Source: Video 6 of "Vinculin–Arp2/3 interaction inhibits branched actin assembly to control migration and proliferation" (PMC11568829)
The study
The authors use MCF10A cells, an immortalized but not transformed human mammary epithelial line, to ask what the binding of vinculin (a protein of cell-matrix and cell-cell adhesions) to the Arp2/3 complex (which nucleates branched actin) does. They compare parental cells with vinculin knock-out cells and with knock-in cells carrying the point mutation P878A, which impairs Arp2/3 binding, in both vinculin alleles.

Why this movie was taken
It is part of the tests of cell-cell interactions in a 3D setting. Left panel, labelled MCF10A: parental cells. Right panel, labelled KI: P878A knock-in cells. Cells were sandwiched between two layers of collagen type 1 gel and kept in medium for 1 day before imaging. Phase contrast, no fluorescent marker. One frame every 10 min; the printed clock runs from 0 to 1190 min over 120 frames. Scale bar 15 µm.

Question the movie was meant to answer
How do cells of each genotype behave towards their neighbours in 3D collagen over time, and does the P878A mutation make a difference?

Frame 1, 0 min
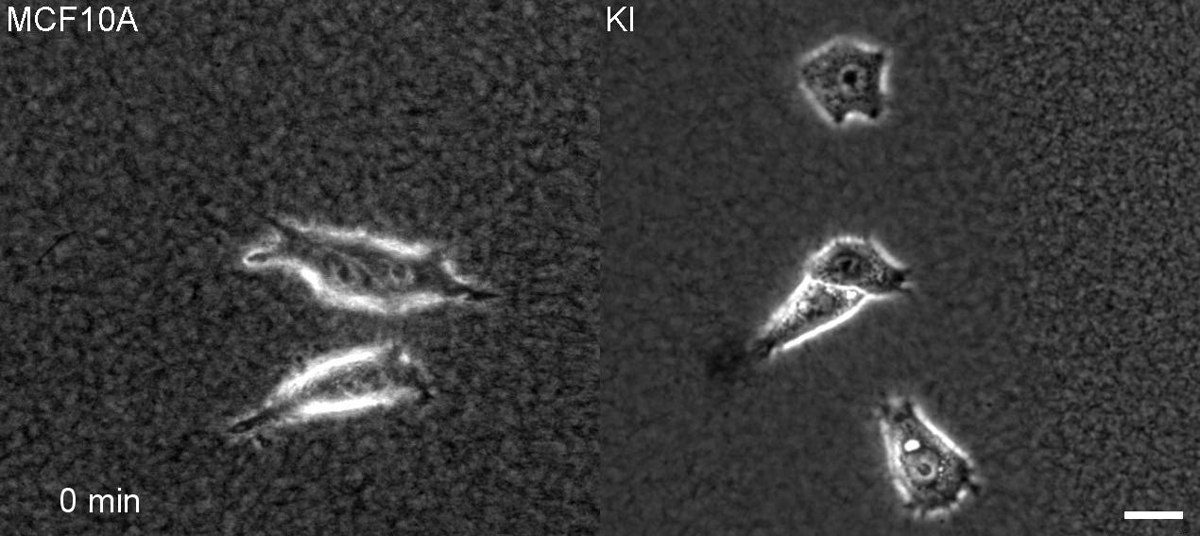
MCF10A cells are mammary epithelial cells that grip collagen through integrins and each other through cadherins. Vinculin serves both sites: under tension it binds talin at matrix adhesions and α-catenin at cell-cell junctions, linking them to contractile actin. It can also bind Arp2/3, whose branched actin pushes membrane forward and, in kidney epithelium, drives junctional protrusions that help keep cell-cell contacts intact [PMC10173786]. P878A weakens that one link while leaving vinculin present, so the movie asks whether cells that meet in collagen still stay together.

After a day in the gel, both genotypes have spread and are anchored. The parental cells are drawn out into spindles with tapered tips, probably where they pull on collagen. The upper spindle holds what look like two nuclei with a faint curved line running between them, so it is probably two tightly joined cells, although a line this faint does not rule out one binucleate cell; a separate spindle lies just below. Among the knock-in cells, two are solitary, more polygonal and short-cornered, while two others share a sharp, phase-bright border. The mutation therefore does not prevent contact; whether contacts last is still open. The bright border might mean a looser or thicker junction, but phase halo alone could produce it.

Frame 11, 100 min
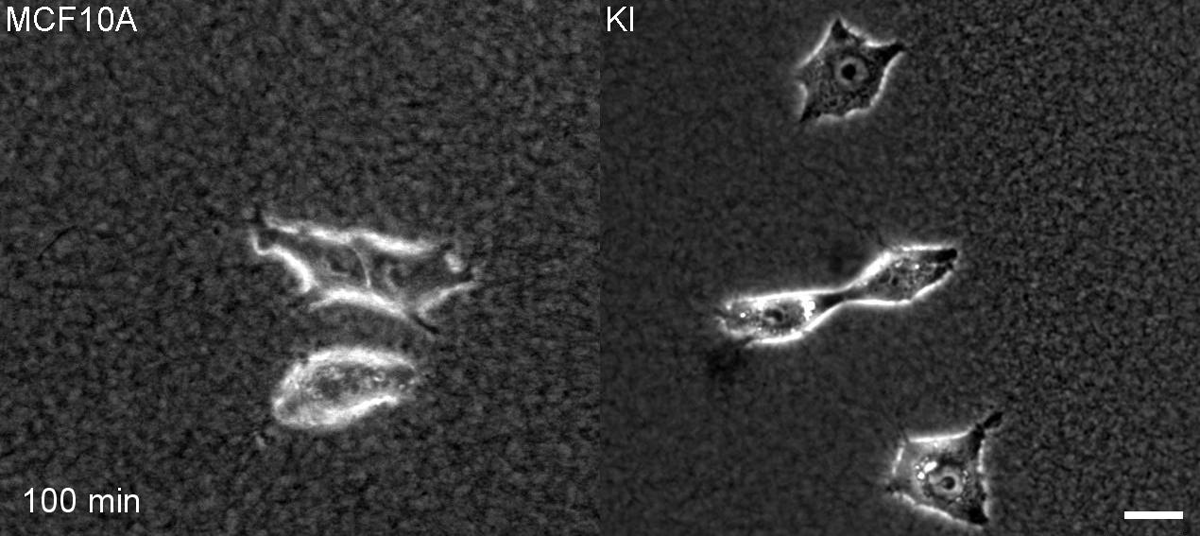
The knock-in pair is pulling its junction apart. The two cells move in opposite directions, each led by a dark protrusion at its far end. Their broad shared border shrinks to a narrow neck within about 30 min, and by 100 min the neck has been drawn into a thin bridge. The bridge still holds, so some adhesion, probably cadherin-based, is resisting the traction. With Arp2/3 binding impaired, the junction may lack the branched actin needed to spread membrane back over the contact as tension peels it. Ordinary contact repulsion, or sister cells parting after division, would look similar, and this is one pair.

The curved line between the nuclei of the upper parental spindle is sharper at 10 min, recurs through the interval and is clear at 100 min, favouring two joined cells over one binucleate cell. They stay side by side while their outer tips extend and retract. The parental cell below withdraws its tapered ends and shortens to an oval, probably releasing its grip on collagen. The solitary knock-in cells keep remodelling their corners with little net travel, so protrusion itself is clearly not abolished.

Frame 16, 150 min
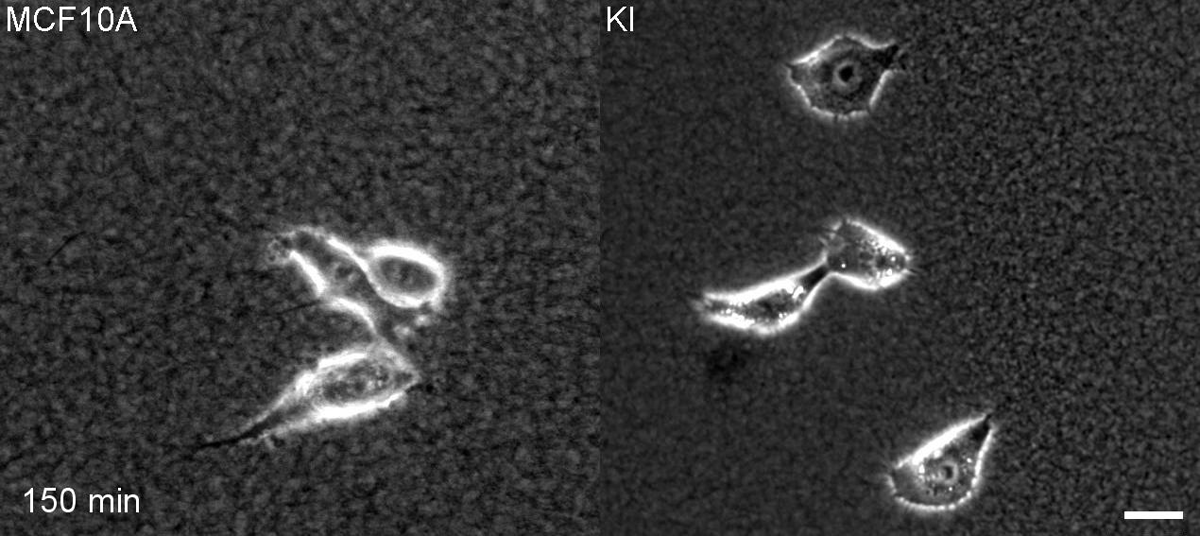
The knock-in pair has stopped separating. Its upper cell loses the dark leading protrusion between 110 and 130 min, draws back toward its partner and puts out fine spikes beside the contact, so the pull on the junction probably eases. The cells stay joined only where the partner's dark, tapered stalk meets this cell; the broad border does not re-form. My earlier reading of a junction being pulled apart was therefore premature: the contact is narrow but persistent. That fits poor junction expansion, but a change of direction could explain it too.

In the parental pair, the boundary lengthens into a clear curve, confirming two cells. One partner then withdraws its tips from 130 min and is a compact, bright oval by 150 min, still pressed against its neighbour. It may be rounding for mitosis or merely releasing collagen. The neighbour reaches down to the lower cell, which has re-extended a long process away from them, and the two appear to touch by 150 min, although overlap in depth is possible.

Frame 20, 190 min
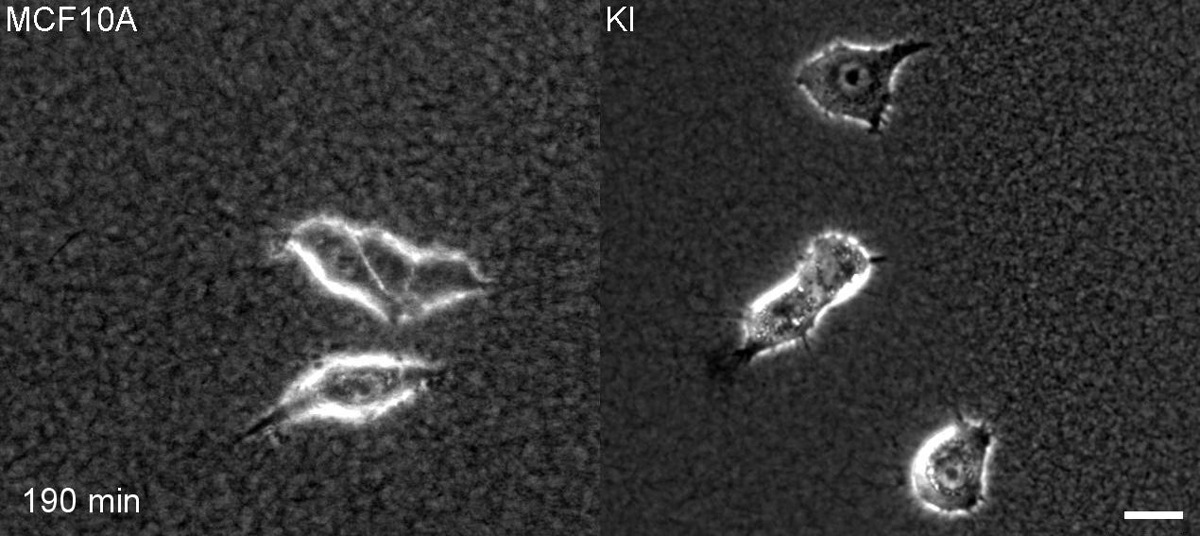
The rounded parental cell was in mitosis, which settles the earlier doubt: it is nearly spherical at 160 min and has become two daughters by 170 min. The actomyosin ring has evidently cleaved it within one frame interval. The daughters respread by 190 min, and the bright cleft between them gives way to a faint border. The older neighbour stays attached throughout, its boundary with the nearer daughter now thin and straight, probably cadherin-based and under tension. Division has thus made a cohesive trio. The lower cell is now clearly separate, so its apparent touch was brief or only overlap.

The knock-in pair comes back together. The stalk shortens and thickens from 160 min, and by 190 min the cells form one compact body with almost no notch at the contact. My suggestion that the mutant junction cannot re-expand is therefore weakened, although no border is resolved and the cells may partly overlap. The solitary knock-in cells only reshape their corners.

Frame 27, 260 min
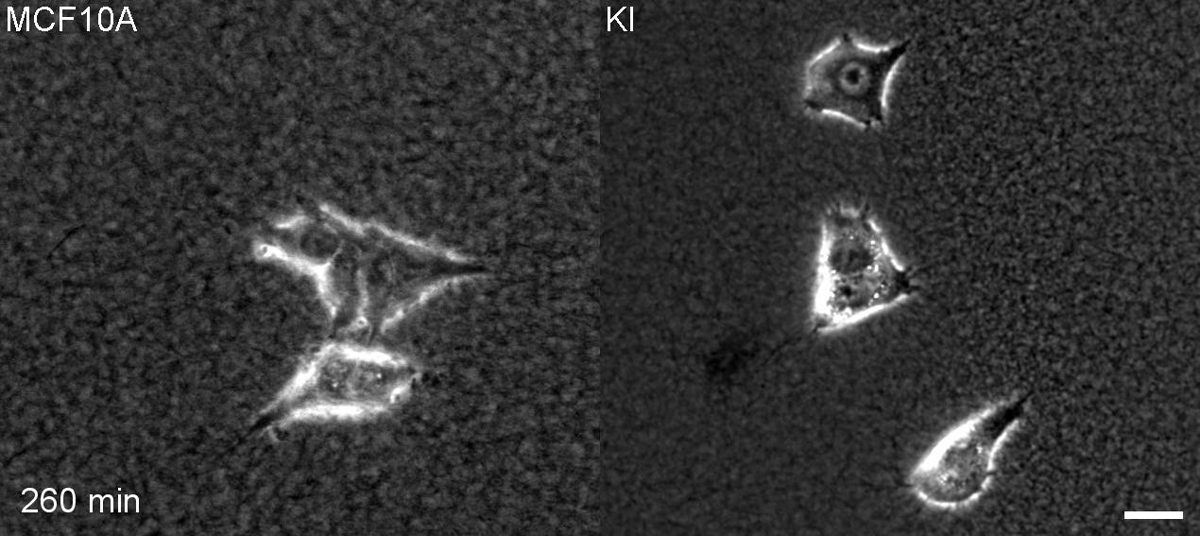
The parental group divides again and stays joined. The older neighbour rounds into a bright, smooth oval from 200 to 220 min, leaving a small blob where its tip had been anchored. At 230 min two rounded daughters occupy its place, so this was mitosis and the group now holds four cells. By 240 min one daughter has respread outward while the other is still rounded against the group. Both remain attached as they flatten, suggesting that the junctions survive the rounding. The group also extends down to the lower cell and seems to touch it by 240-260 min, though depth overlap remains possible.

The knock-in pair tightens further. A border between two nuclei shows at 210-220 min; then the lower cell releases its far anchorage and swings in beside its partner, forming a compact triangle by 240 min. This further weakens the idea that the mutant contact cannot expand. The dark patch at the old anchorage outlasts the cell, so it is probably compacted collagen or retraction remnants, not simply the protrusion I described. The lowest knock-in cell polarizes into a teardrop but meets no neighbour.

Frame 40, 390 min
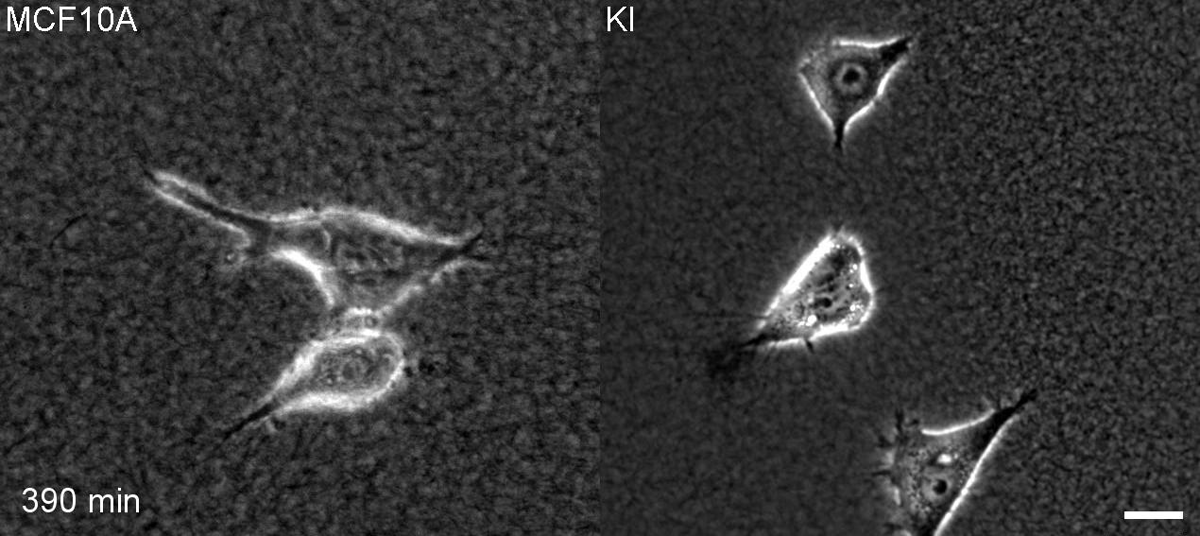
The knock-in pair now travels and changes shape as a unit. It releases its lower corner by 300 min, becomes a shared oval by 320 min, and by 350 min shows two nuclei with a fine border running between them. The two cells are therefore apposed along a broad contact, which further weakens the idea that the mutant junction cannot expand. From 340-350 min the pair sends spiky protrusions back toward its old anchorage, along fine dark streaks that had stayed in the gel after it left. It gathers these into a dark tip by 370 min and reaches the lasting dark patch by 390 min. This fits compacted collagen or adhesive remnants offering a renewed grip, though chance is possible.

The parental group stays cohesive, drawing into a smoother outline while one end extends a long process into the gel, probably for traction. Its inner borders fade, so I cannot resolve all four cells counted earlier. It separates slightly from the lower cell at 350-370 min, then appears to meet it again by 390 min. The lowest knock-in cell spreads a broad, spiky edge but remains alone.

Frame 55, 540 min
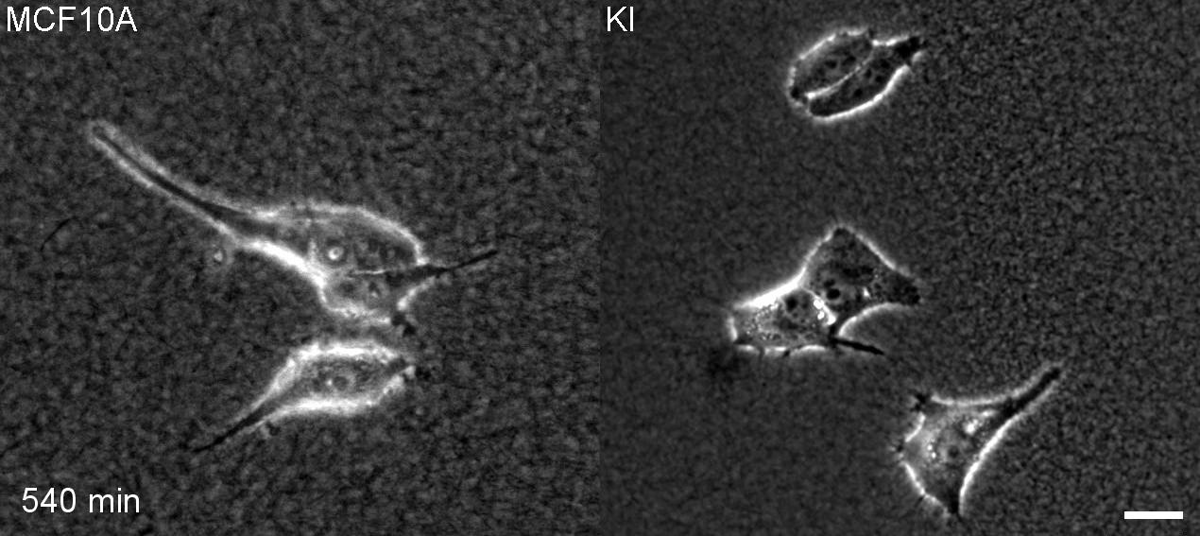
The upper solitary knock-in cell divides, giving a mutant counterpart to the parental divisions. It gives up its corners by 440 min, is a bright sphere from 450 min, elongates at 470 min and is two daughters by 480 min. They flatten side by side as the bright cleft thins to a narrow line by 540 min. P878A therefore blocks neither rounding, cytokinesis nor early apposition of daughters; whether they stay joined is the next test.

The older knock-in pair stretches into a shared spindle by 460 min, its cells probably pulling on collagen at opposite ends. From 490 min notches appear beside the contact, and a fine curved border about 12-15 µm long becomes visible between the two nuclei by 500-510 min. By 540 min it is a little straighter, and bright granules in one cell lie against it, so its brightness does not show loosening. The junction holds under diverging traction. The lowest knock-in cell, still alone, throws one long process into the gel by 500 min.

The parental group stays compact with fine inner borders while its long process extends further. From 490 min a gap separates it from the lower cell, so that contact, if real, never matured.

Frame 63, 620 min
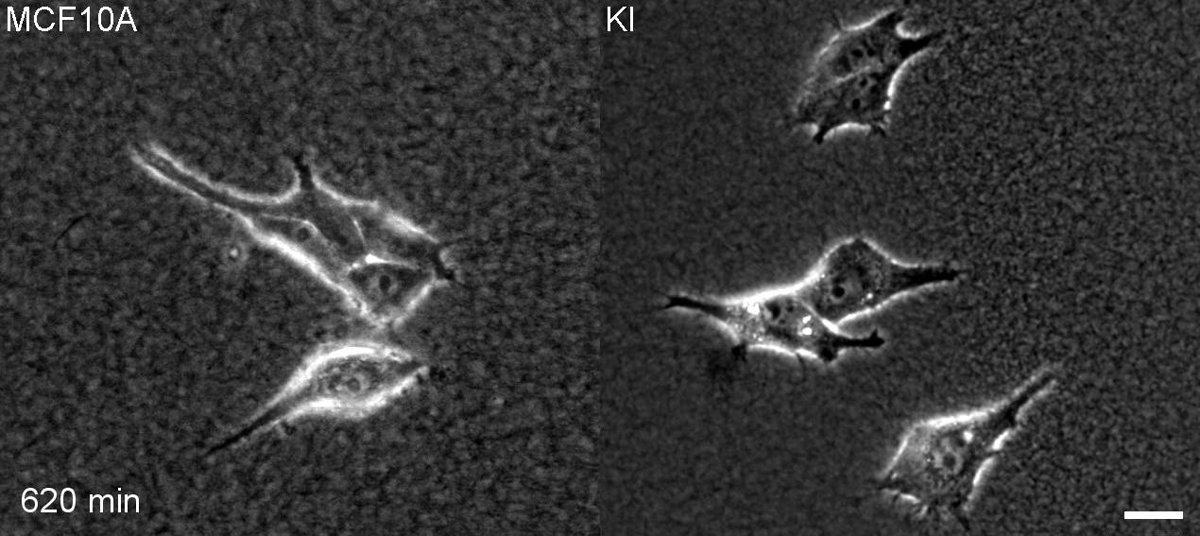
The older knock-in pair holds its junction while both cells pull outward. From 550 min one cell sends a process away from its partner, which by 620 min has extended its own tapered process in the opposite direction, so the contact is probably under tension. The border between the nuclei straightens and tilts but stays roughly 14 µm long, so the pull reorients the junction without shortening it. The other knock-in daughters also stay together: they flatten and grow spiky corners, probably new matrix grips, while their border fades to a faint line.

The parental group redistributes its anchorage, shortening its long process, withdrawing the opposite one and raising a new protrusion from 590 min. Its inner borders sharpen, supporting at least three joined cells. It nearly meets the lower cell again, but contact is unresolved. So far, both genotypes remain joined while remodelling matrix contacts.

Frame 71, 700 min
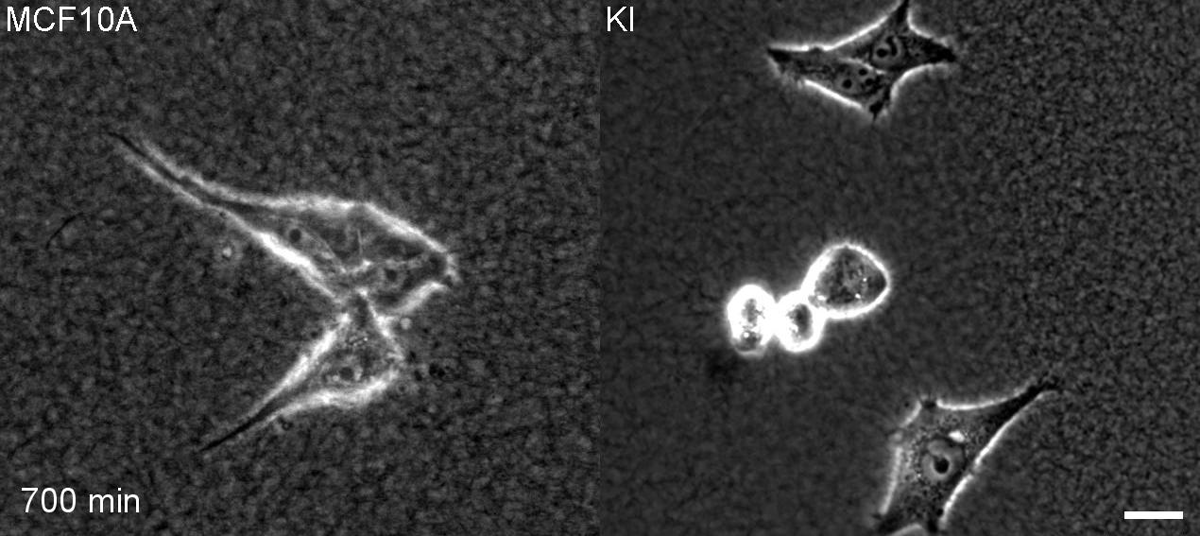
The older knock-in pair goes through a division without losing its contact. The granule-rich cell draws in its processes by 650 min, rounds by 670 min, is a bright sphere at 680-690 min and has become two daughters by 700 min. Its partner stays attached throughout, although the contact narrows as the cell rounds. The nearer daughter keeps the junction with the partner and the outer one touches only its sister, so the mutant junction survives mitotic rounding here, as in the parental group. The partner then gives up its own tip and becomes smooth and bright, its nucleoli no longer distinct at 700 min; it may be entering mitosis, or merely losing its grip on collagen.

The upper knock-in daughters stretch to opposite corners but keep a fine shared border.

In the parental panel, contact with the lower cell is made, lost and made again. The group spreads a foot with dark spikes down onto it at 630-650 min but withdraws by 660 min; then from 670 min the lower cell raises a tip of its own that meets the group. That apparent contact persists to 700 min, making real adhesion more likely, though overlap remains possible.

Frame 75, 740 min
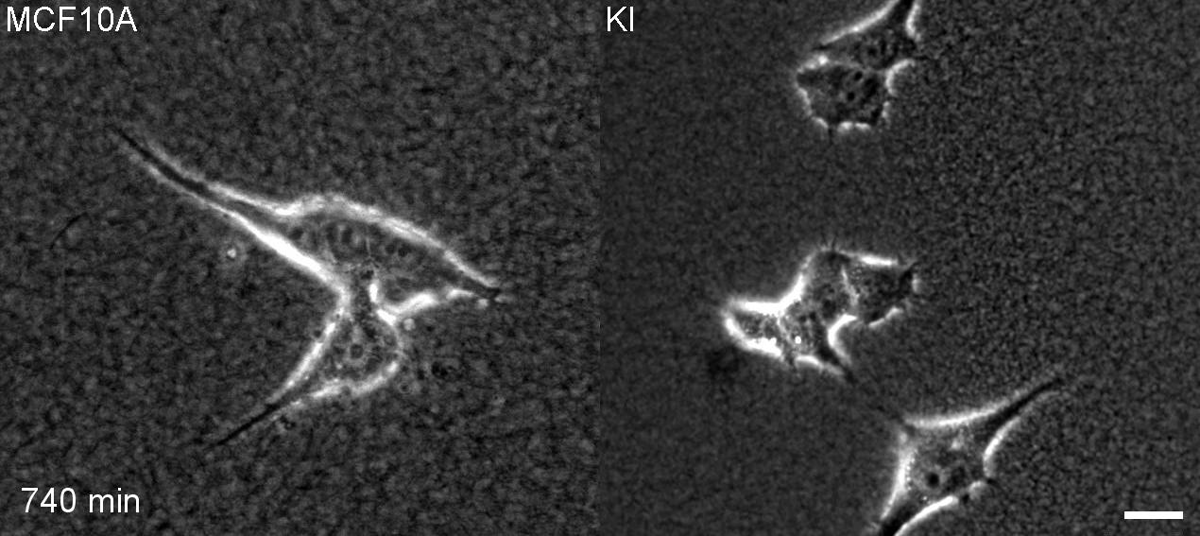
The older knock-in pair has become a joined group of four. The smooth partner was indeed entering mitosis: it is a sphere at 710 min and two daughters by 720 min. It divides within about 20 min of its neighbour, which fits my earlier suggestion that the pair were sisters, though chance is possible. The inner daughters respread against each other by 730 min, so the original junction appears to survive both divisions. The bright cleft between the newest daughters thins to a fine border by 740 min.

The group also sends a tapered process toward the lowest knock-in cell, which raises a facing corner. A faint dark strand spans the gap, probably aligned collagen or a thin protrusion, but no cell contact is resolved. The upper daughters withdraw an outer tip yet stay joined.

In the parental group, the lower cell's tip broadens into a neck whose outline runs continuously into its neighbours, strengthening the case for real adhesion. The group meanwhile extends its right-hand tip.

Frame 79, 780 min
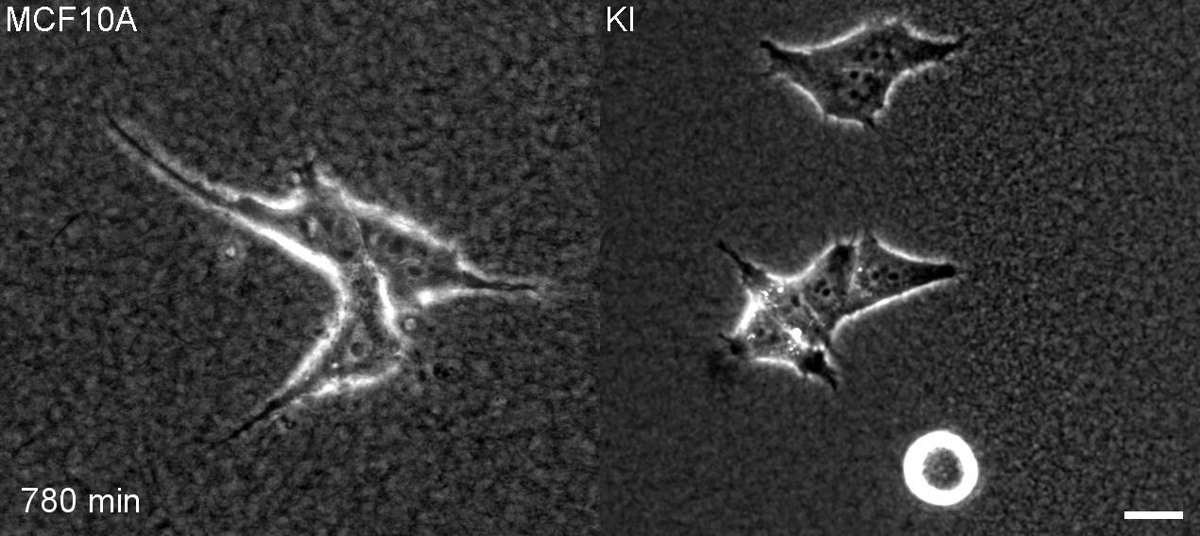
The knock-in group of four consolidates its junctions while re-gripping collagen. Its daughters flatten from 750 min, and by 780 min fine borders separate the cells along broad contacts, with dark, spiky corners on the outside probably marking new matrix grips. Newly divided P878A cells can therefore build extended contacts under outward pull. The upper daughters also stay joined as they stretch into a shared spindle, although their border fades by 780 min.

The lowest knock-in cell abandons the approach. It withdraws its facing corner by 750 min, is a teardrop at 760 min and a bright sphere from 770 min, probably entering mitosis. The strand across the gap vanishes with that corner, so it was probably a thin protrusion, or collagen that relaxed once the pull ceased.

In the parental panel, the lower cell pushes up into the group. A fine border caps its neck at 760-770 min, favouring true apposition over overlap, then merges into a longer inner boundary by 780 min, probably as junctions rearrange.

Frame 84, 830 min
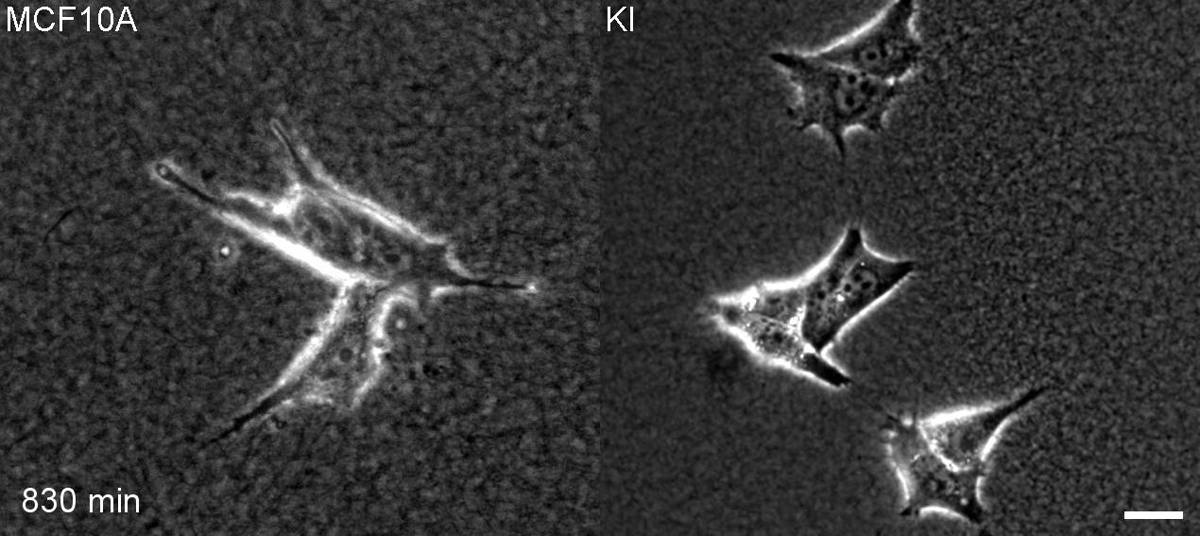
The lowest knock-in cell was indeed in mitosis. It remains a sphere at 790 min, is two daughters at 800 min and has respread by 810 min. Their broad bright cleft narrows to a curved border by 830 min, so a fourth P878A division yields adjoining daughters. One raises a corner toward the group of four as a faint strand reappears across the gap, which fits a link tied to traction, but no cell contact is resolved.

The group of four swaps grips without coming apart. One end withdraws its long process by 800 min and spreads two corners, while the opposite cells draw into a shared tip. The border between the two halves sharpens and brightens by 830 min, probably from tension or thicker edges rather than detachment. The upper daughters also keep a clear border.

In the parental group, the lower cell withdraws from among its neighbours, leaving a border at its neck by 820-830 min. This shows that the contact is remodelled but apparently kept, while the group shortens its long process and extends another.

